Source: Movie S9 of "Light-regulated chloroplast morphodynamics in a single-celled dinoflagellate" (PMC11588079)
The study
The authors expose the nonmotile, crescent-shaped alga Pyrocystis lunula, which has a thick cell wall, to controlled light and use brightfield and confocal microscopy to examine its chloroplast, a net-like structure of connected strands, and how the cell senses light.

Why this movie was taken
It is one of the local stimulation experiments. A 488 nm laser at low irradiance (3.25 mW/cm²) is applied to a small region at the cell periphery, first on the upper side and later on the lower side. The white box marks the stimulation region. Methods give 6.8 × 6.8 µm and 7.8 s per peripheral stimulus. Red-to-yellow colour is chloroplast autofluorescence (637 nm excitation; brighter is more signal); no label was added and no drug treatment is mentioned. Single panel, confocal; whether a slice or a projection is not stated. Printed clock 0.0 to 16.3 min over 43 frames, about 23 s apart if evenly spaced. Scale bar 30 µm.

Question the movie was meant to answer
How does the chloroplast behave, near the stimulated region and elsewhere in the cell, when light is given to one small peripheral region and then another?

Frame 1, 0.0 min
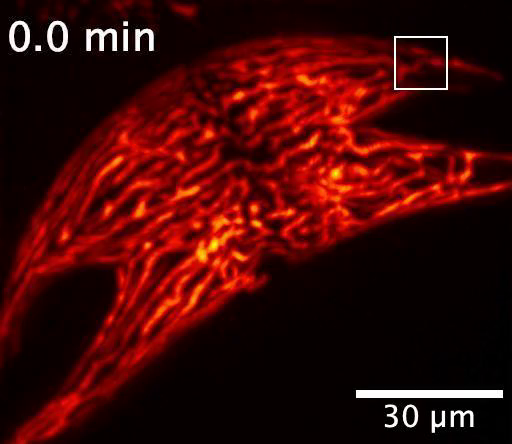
Pyrocystis lunula lives inside a rigid, crescent-shaped wall, so it cannot swim or bend away from excess light and adjusts its light capture by rearranging what lies within. The chloroplast is a net of connected strands carried in thin cytoplasm around a large vacuole. From other work on Pyrocystis, it spreads toward the periphery in dim daytime light and draws back toward the cell centre in strong light or at night, movements thought to depend on the cytoskeleton. The experiment asks whether blue light on one small patch makes only nearby strands retract, or whether the signal travels through the whole cell.

At the start the chloroplast is spread out, the light-harvesting state. Chlorophyll autofluorescence follows fairly straight strands lengthwise into both arms of the crescent, along the convex and concave sides, while strands in the middle are more tortuous, densely packed and locally brighter, probably where more plastid is stacked or bundled. The smooth-edged dark bays between the two sides are probably vacuole, free of chloroplast. The stimulation box sits over a thin chloroplast extension on the upper side, whose strands still reach through and beyond it. One frame cannot show whether the light has been delivered yet, but no retraction is evident there.

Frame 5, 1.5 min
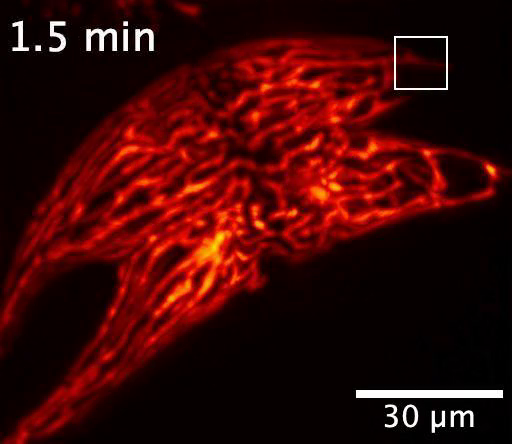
The chloroplast is now withdrawing from the stimulated arm of the cell, and the response is already wider than the stimulated patch. The thin extension through the box shortens steadily, its tip moving roughly 10 µm toward the cell centre in 1.5 min while its remaining autofluorescence fades, probably from thinning or leaving focus.

On the concave side of the same arm, outside the box, the strands also pull back: their outer end comes into view as a closed loop with a bright tip, probably plastid gathering at the retreating edge. A cross-strand further in moves about 6 µm centreward, so the net is drawn in while still connected.

The opposite arm still reaches out of view, but its net is being drawn in too. Strand junctions along both its sides move about 1–3 µm centreward, against 3–4 µm for strands at a similar distance from the centre in the stimulated arm. Both arms move from the first interval, without a visible delay.

This suggests a signal or mechanical pull reaching the whole cell, strongest in the lit arm, with cytoskeletal motors a plausible driver. Without an earlier baseline, a contraction already under way or a response to the imaging light cannot be excluded; only the imbalance between the arms points to the patch.

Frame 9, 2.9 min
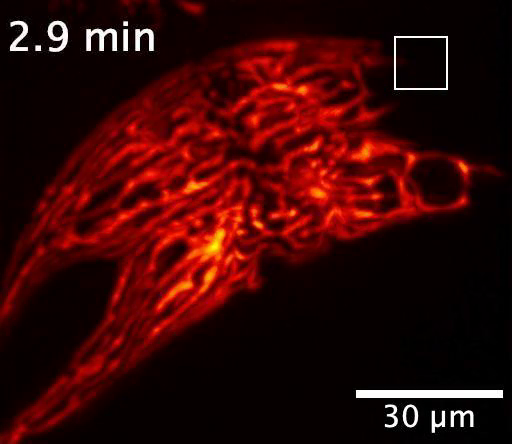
The chloroplast keeps draining from the stimulated arm, and both sides retreat at similar speed, so the response is no longer confined to the lit patch. The thin extension in the box withdraws slowly until about 2.2 min, then faster, leaving the patch almost empty of chlorophyll. The thicker net edge behind it and the outer loop on the concave side each move about 6 µm centreward, roughly 4 µm/min.

The loop changes from a tapered arch to a nearly round ring without getting much shorter, because its inner cross-strand retreats along with its tip. The net is therefore being carried inward rather than simply shrinking at its end. Rounding suggests tension in the strands, perhaps around vacuole or a cytoplasmic pocket. A faint thread still runs outward from the ring's bright corner, probably plastid left stretched behind it.

The opposite arm keeps its full reach but goes on drawing in, its junctions moving another 1–2 µm centreward. On its convex side a strand group draws away from the outer bundle with a blunt end, so the distant response is remodelling the net as well as shifting it, more slowly than in the stimulated arm.

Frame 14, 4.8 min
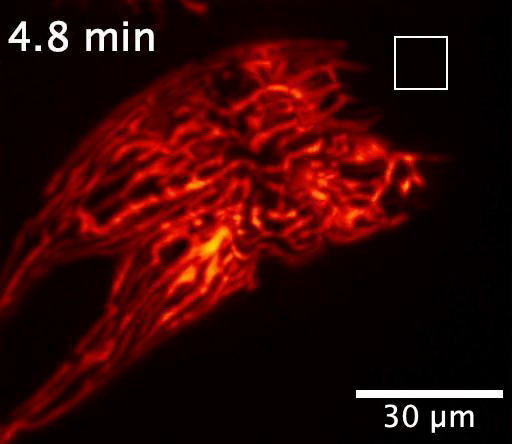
The chloroplast is still drawing out of the stimulated arm, but its outer net is now also collapsing as it retreats. On the concave side, the ring's tip moves about 9 µm centreward, fastest between 3.3 and 3.7 min, while its inner cross-strand moves only about 4 µm. The ring therefore shortens, turns angular and, by 4.4 min, opens on its inward-curving side into a bright-ended hook. A strand probably broke or left the focal plane; the knobs are probably plastid recoiling or gathering at free ends. So the net is both carried inward and remodelled. A faint thread still trails outward.

Behind the emptied box, the net edge retreats more slowly, about 5 µm, so withdrawal continues outside the patch.

The opposite arm still reaches as far as can be seen, but its strands thin and separate as its junctions move another 2–3 µm centreward, a few of them further. The blunt strand group on its convex side retreats and bends into a hook. Most of the features followed there are now 5–9 µm closer to the centre than at the start, so the withdrawal involves the whole cell, even though that arm's long outer strands remain in place.

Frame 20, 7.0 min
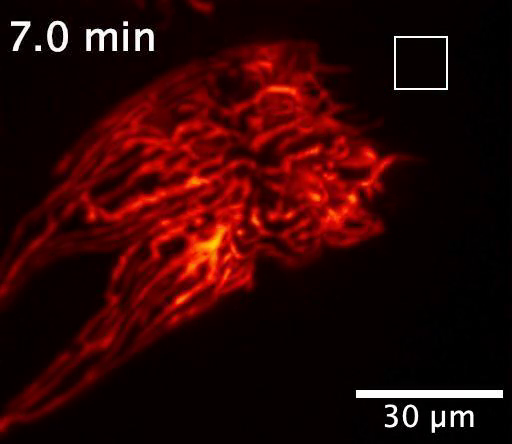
The stimulated arm's chloroplast is still withdrawing, but more slowly, at roughly 2–2.5 µm/min, and its fringe is being folded into the denser net. On the concave side, the open hook collapses onto its inner cross-strand by about 5.5 min. The cross-strand then bends and is drawn in, with bright knots where plastid is probably gathering. The outward thread persists, so some plastid may still be attached to cortical cytoplasm.

Behind the empty box, the outer loops crumple into a tight mesh and the net edge moves back about 5–6 µm. The central strands barely shift, so the perimeter is compacting against a fairly stable core, as expected if motors draw strands toward the cell centre. Slowing could mean a fading signal or resistance from packed strands.

The opposite arm slows in parallel. The blunt strand group on its convex side retreats about 3 µm and junctions on its concave side only about 1–2 µm, while long strands still reach out of view. The whole view also turns by nearly 2°, which adds sideways movement but cannot draw strands inward. Slowing together suggests the two arms share one fading signal or one mechanical limit.

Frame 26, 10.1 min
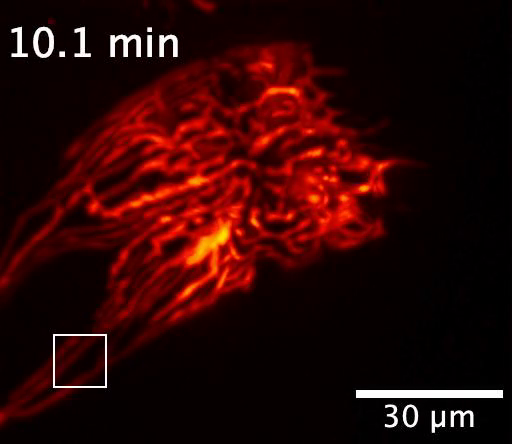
The first response has run its course. In the arm stimulated first, the net edge has almost stopped, its bright knots shift only locally, and the outward thread and fine spikes persist without re-extension. The chloroplast therefore holds its contracted position, probably because the signal has faded or the packed net resists further pulling.

Between 7.7 and 9.0 min, the stimulation site moves to the concave side of the opposite arm, where long strands still cross it. Across that gap neither arm moves measurably, so the distant withdrawal has paused as well. A pause in the imaging light could also explain this, if that light contributes.

After 9.0 min the opposite arm stirs again, but only slightly: the blunt strand group on its convex side gains about 1 µm. Inside the box the strands are thinner and dimmer by 10.1 min, continuing a fading that began before the box moved, and a beaded junction near the patch has dispersed, although no end has pulled out of the box. The bright plastid nearer the cell centre has not brightened, so material lost from the patch cannot be traced there. This may be the start of a second response, but it is not yet distinct.

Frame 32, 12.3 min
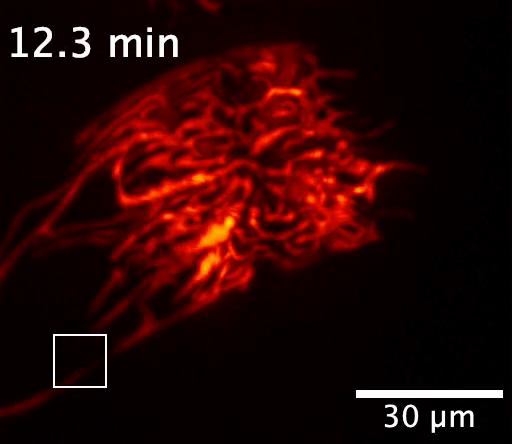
The second stimulated arm is now clearly retracting its chloroplast, so local light can be followed by a fresh, largely arm-wide withdrawal while the first arm stays contracted. Beside the patch, a rounded strand end appears at 10.5 min and travels about 12 µm centreward by 12.3 min, trailing a tail that clears the box. A second strand lets go further out: its free end crosses the patch between 11.6 and 12.3 min, running about 20 µm in 0.7 min, far faster than any junction. A nearby strand junction moves about 8 µm, and by the end only a faint thread crosses the patch to plastid still lying beyond it, so the strand is draining or has nearly parted there.

On the unlit convex side, a junction is drawn inward about 13 µm, fastest from 10.8 to 11.6 min (roughly 7–8 µm/min), and the blunt strand group withdraws about 6 µm. Coming after a pause, that acceleration favours a response to the second stimulus. Straightened strands meeting at sharp junctions suggest tension, probably from cytoskeletal motors pulling a linked net.

The central strands barely move, and a slow 2° turn of the view cannot produce movement toward the centre. The first arm's net edge shifts only about 1–2 µm further centreward, leaving thin threads outside it.

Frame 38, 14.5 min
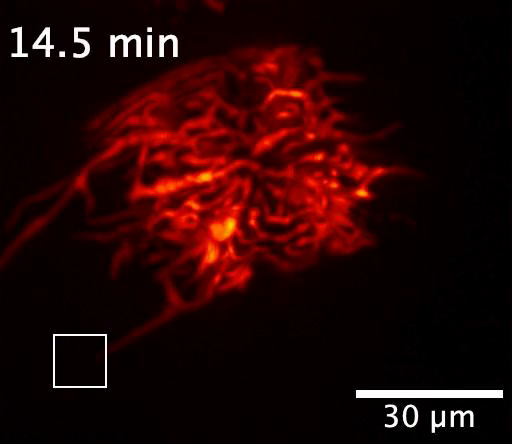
The second arm is still draining towards the cell centre, and on its concave side the chloroplast has now almost left the lit patch. The strand across the patch is drained from both ends inward: behind the retreating junction lies a thin, faint stretch, and the brighter plastid beyond it slides centreward along the same line, crossing the patch and closing that gap by about 13.7 min. The thread's outer end comes into view at 13.4 min, then runs about 20 µm centreward in 1.1 min, clearing most of the box by 14.5 min. This is far faster than the roughly 3 µm/min of the junction it hangs from, so the thread is shortening as well as being towed. Because its plastid was already sliding inward before the free end appeared, flow along a cytoplasmic track is plausible, with recoil after losing an outer anchorage the alternative.

On the unlit convex side, a junction travels about 11 µm inward at a fairly steady 5 µm/min, while long strands still reach outward. Between the two sides, a straight strand shortens and curls into a hook, as if its tension were released.

The core and the first arm barely change, so that arm has not re-expanded while the second contracts.

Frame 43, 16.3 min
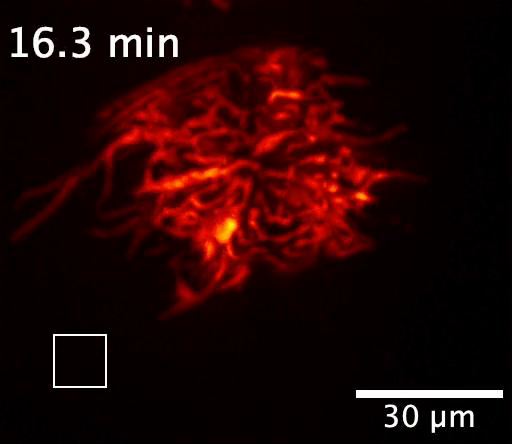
The second arm's withdrawal is winding down, as the first arm's did. On the concave side, the thread's free end clears the patch and runs about 6 µm in the first 0.4 min, then only about 8 µm over the next 1.4 min. The junction it hangs from moves just 3-4 µm, so most of this is the thread shortening into a stub; the slowing could be spent recoil or a flow that is fading.

On the unlit convex side, the junction slows to about 3.5 µm/min. By 15.6 min the end of a long strand has come into view, and it retreats at a similar speed, as if towed. A side branch from that junction lengthens inward to meet deeper strands, probably stretched between parts moving differently.

The core stays put and the first arm has not re-expanded. The movie therefore ends with most chloroplast gathered centrally after two rounds of withdrawal: the first drew in both arms, the lit one further and faster, and the second drew in mainly the newly lit arm, the other being already contracted. Local light seems to bias where the net retracts rather than confine it, though there is no unstimulated control here.

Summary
*Pyrocystis lunula* adjusts light capture inside its rigid wall by moving a connected net of chloroplast. At 0.0 min the net is spread along both arms. By 1.5 min it is withdrawing from the first stimulated arm, on the lit convex side and the unlit concave side alike, and junctions in the opposite arm are also moving centreward, more slowly. By 2.9 min the patch is almost empty of chlorophyll signal. Outer strands form a ring, which collapses into denser net by about 5.5 min. By 7.7 min features in the opposite arm have moved roughly 6–10 µm inward, and across the gap to 9.0 min both arms are nearly still.

The box moves to the other arm between 7.7 and 9.0 min. That arm's retraction picks up from about 10.5 min, is clear by 12.3 min, and a long thread clears the patch soon after 14.5 min. At 16.3 min most chloroplast lies centrally, and the first arm's main net has not re-expanded. Total autofluorescence falls by about half, so gathering is seen from strand positions, not from a brighter core. From other work this is a light-avoidance posture. Cytoskeletal motors probably drive it, while strand connections pass on tension, but neither the photoreceptor nor the motor is visible here.

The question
Partly answered. The lit arm retracts furthest, far beyond the lit region, but the first response is not confined to it: the opposite arm draws in from the first minute and slows in parallel (1.5 to 7.7 min). After the second stimulus, the newly lit arm retracts on both sides after a pause, including its unlit convex side (10.5 to 16.3 min), which supports a causal link. The first arm then moves little, but it was already contracted. In the paper's other peripheral-stimulation movie, the far arm also moves, at roughly half the speed of the lit one.

There is no baseline or unstimulated control, and both arms already move in the first interval, so an earlier start or an effect of imaging light remains possible. Pulse timing is not shown. The drawn box spans nearly 11 µm, not 6.8 µm, so the exact lit area is unclear. A diffusing signal and mechanical pull cannot be separated.

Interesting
1. Strands converge on a dark central hub that barely moves while the outer net collapses (0.0 to 16.3 min). It could be the anchor or cytoskeletal organising site, perhaps near the nucleus. The hub is clear, its role a guess. Label nucleus, actin and microtubules, then depolymerise each filament type.

2. Free strand ends in the second arm run far faster than the junctions: about 20 µm in 0.7 min (11.6 to 12.3 min) and about 20 µm in 1.1 min (13.4 to 14.5 min). In the second case plastid was already sliding inward along the thread. Either strands carry tension released when outer anchors fail, or plastid flows along tracks. Moderately sure of the speeds, less of the cause. Cut single strands by laser and measure recoil, with and without motor inhibitors.

3. Fine threads persist outside the first arm's net. The view, neighbouring cell included, turns about 11° during the movie; allowing for this, two threads reach only about 1–2 µm further at 16.3 than at 7.0 min, and another not at all. They are more likely tethers than early re-extension. Low confidence. Image longer in three dimensions, with a wall marker, through dark recovery.

